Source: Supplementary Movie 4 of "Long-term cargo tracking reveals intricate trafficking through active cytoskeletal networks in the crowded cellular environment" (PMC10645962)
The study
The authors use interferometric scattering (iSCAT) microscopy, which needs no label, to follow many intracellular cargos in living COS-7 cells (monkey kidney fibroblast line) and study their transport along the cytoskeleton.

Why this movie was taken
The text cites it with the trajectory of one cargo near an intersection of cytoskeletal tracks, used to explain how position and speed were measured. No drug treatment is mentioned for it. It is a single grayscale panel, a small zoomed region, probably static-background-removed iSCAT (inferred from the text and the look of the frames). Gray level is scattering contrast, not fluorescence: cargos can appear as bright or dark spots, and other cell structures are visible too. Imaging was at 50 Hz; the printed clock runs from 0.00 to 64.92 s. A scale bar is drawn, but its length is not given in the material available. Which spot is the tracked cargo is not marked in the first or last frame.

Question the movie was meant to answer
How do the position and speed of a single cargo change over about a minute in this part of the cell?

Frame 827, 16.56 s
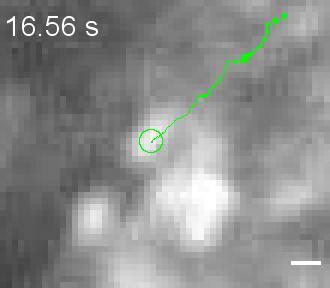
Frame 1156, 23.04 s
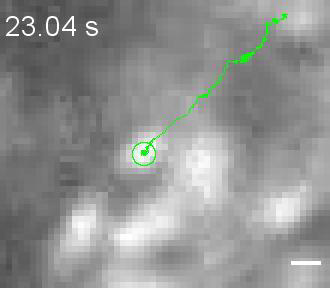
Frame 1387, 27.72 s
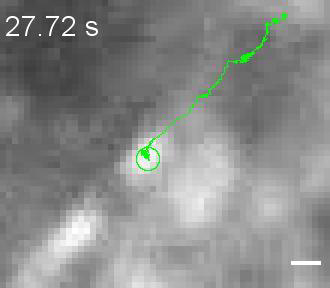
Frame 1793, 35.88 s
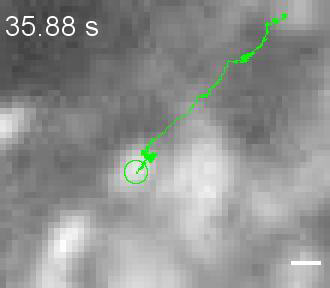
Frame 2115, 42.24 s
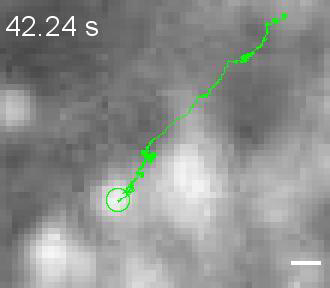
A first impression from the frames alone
Three bodies stall or turn in about the same place at different times, suggesting a hidden crossing. Seen: the neighbour parks here from about 16.5 to 34 s. The elongated body leaving the cluster reaches it at about 24 s on a flat heading, and the combined signal is then a rod lying along the neighbour's oblique heading. The tracked cargo reaches nearly the same place at about 47 s, wanders, then leaves sideways at about 56-60 s on a flat heading close to the incoming body's final approach axis. Established: cargos can pause or switch at filament crossings. Inference: an oblique and a flatter filament meet here, and different cargos reveal both arms without any label. A contact site or dense obstacle could also collect bodies. The notes treat these as separate events.

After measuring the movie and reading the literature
Two unlabelled cargo routes may meet here
In one unlabelled movie of a living cell, two particles rest about 100 nanometres apart at different times and a third fuses with one of them before a body leaves in a new direction, which suggests that two transport routes meet in an area the authors already call a congested intersection.

What could not be tested comes first. Nothing in this movie labels filaments, actin or ER, and no other opened movie shows this spot (0 of 3). The cause of the halts is therefore unknown, and the claim concerns one spot in one movie.

Cargos run along filaments, pause, and sometimes change filament. The first reader proposed that three bodies halting in one place betray a hidden crossing. Two of the three rest there; the third does something else.

The neighbour runs down an oblique route, rests from 16.3 to 35.5 s, then continues down-left. The tracked cargo arrives at 43 s, 75 nm from the neighbour's first resting position, and rests about 110 nm from its mean positions at 48-54 s (200 nm bar). The neighbour has gone by then, so it is not the direct obstacle. This agreement is weak evidence: 20% of the neighbour's path lies within 20 px of that rest.

The elongated body comes from the cluster at about 440 nm/s on a flattening path and fuses with the resting neighbour. Within about 2-3 s a body leaves down the oblique route, while the area straight ahead stays dark. The resting peak stays in place and a second peak appears below it, so the simplest reading is one body turning past the other. But the signals are fused from 24.1 to 24.9 s, and the resting body's axis and brightness change afterwards. The bodies could have exchanged places. The oblique rod itself proves nothing, because the neighbour had that axis earlier.

One further body travels the flat route in reverse at 43-49 s. Intensity change shows two arms meeting near the resting place, with modest contrast on the cluster side. No body clearly goes straight across, so a merge or bend is more likely than a crossing. The tracked cargo's sideways exit overlaps another body and is not independent support.

The paper already captions this movie as at an intersection and calls the area jammed. Fig. 3b plots paths converging there. Supp. Fig. 8 shows only the tracked cargo. The paper matches microtubule intersections with dense cargo and infers an unseen intersection elsewhere. Pausing, switching and reversing at microtubule intersections are established (PMC5482975). What remains new is this one sequence, of modest interest.

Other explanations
1. Coincidence of ordinary pauses (0.35 for the shared resting place). 20% of the neighbour's path lies within 20 px of the tracked cargo's long rest, 40% within 20 px of some tracked pause. It does not explain the flat arrival and oblique departure.

2. Exchange: the incoming body stops and the resting one leaves along its own oblique route (about 0.3). For: fused signal at 24.1-24.9 s, axis change 60° to 48°, summed signal 57 to 71. Against: the resting peak stays near (80,227), and the later blob's length returns towards the original. Even then a flat route ends on the oblique one, but no body is shown to turn.

3. Dense obstacle or contact site, such as ER, actin or adhesion (0.3, compatible with a junction). For: long, wandering rests. Against: one body leaves within 2-3 s. No labels to decide.

4. One curved track joining the oblique route, no crossing (0.45). For: smooth bend in both directions.

5. Blocking by the neighbour as the direct cause of the tracked cargo's rest. Rejected: by 43 s it has left, and a body is at the bottom edge, about 350-500 nm away. A queue further on is not excluded.

6. Interference or tracker artefact: probably affects the 53-63 s exit (0.5).

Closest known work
PMC10645962 (source, opened): same region and the same idea, that label-free cargos reveal intersections. It does not analyse these bodies.

PMC5482975 (opened by passages), the nearest known separate paper: endolysosomes pass, pause, switch or reverse at microtubule intersections (citing Bálint et al. 2013) and pause when their size is comparable with filament spacing. Same behaviours, with filaments imaged; here there is no filament image. Bálint 2013 was searched for, not found and not opened.

PMC5461480 (abstract only): myosin Va cargo at actin crossings in vitro.

Left as new: only this particular one-minute sequence at one spot.

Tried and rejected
Phase correlation for drift failed its shift control. The oblique rod as evidence of a turn: same axis before the merger. The neighbour as direct obstacle: timing. Co-rest as strong evidence: path overlap 20-40%. The tracked cargo's exit heading as independent support: overlapping body. Shape and signal comparison to settle which body left at 25 s: mixed, so exchange is kept as a rival. Only every sixth frame was available.

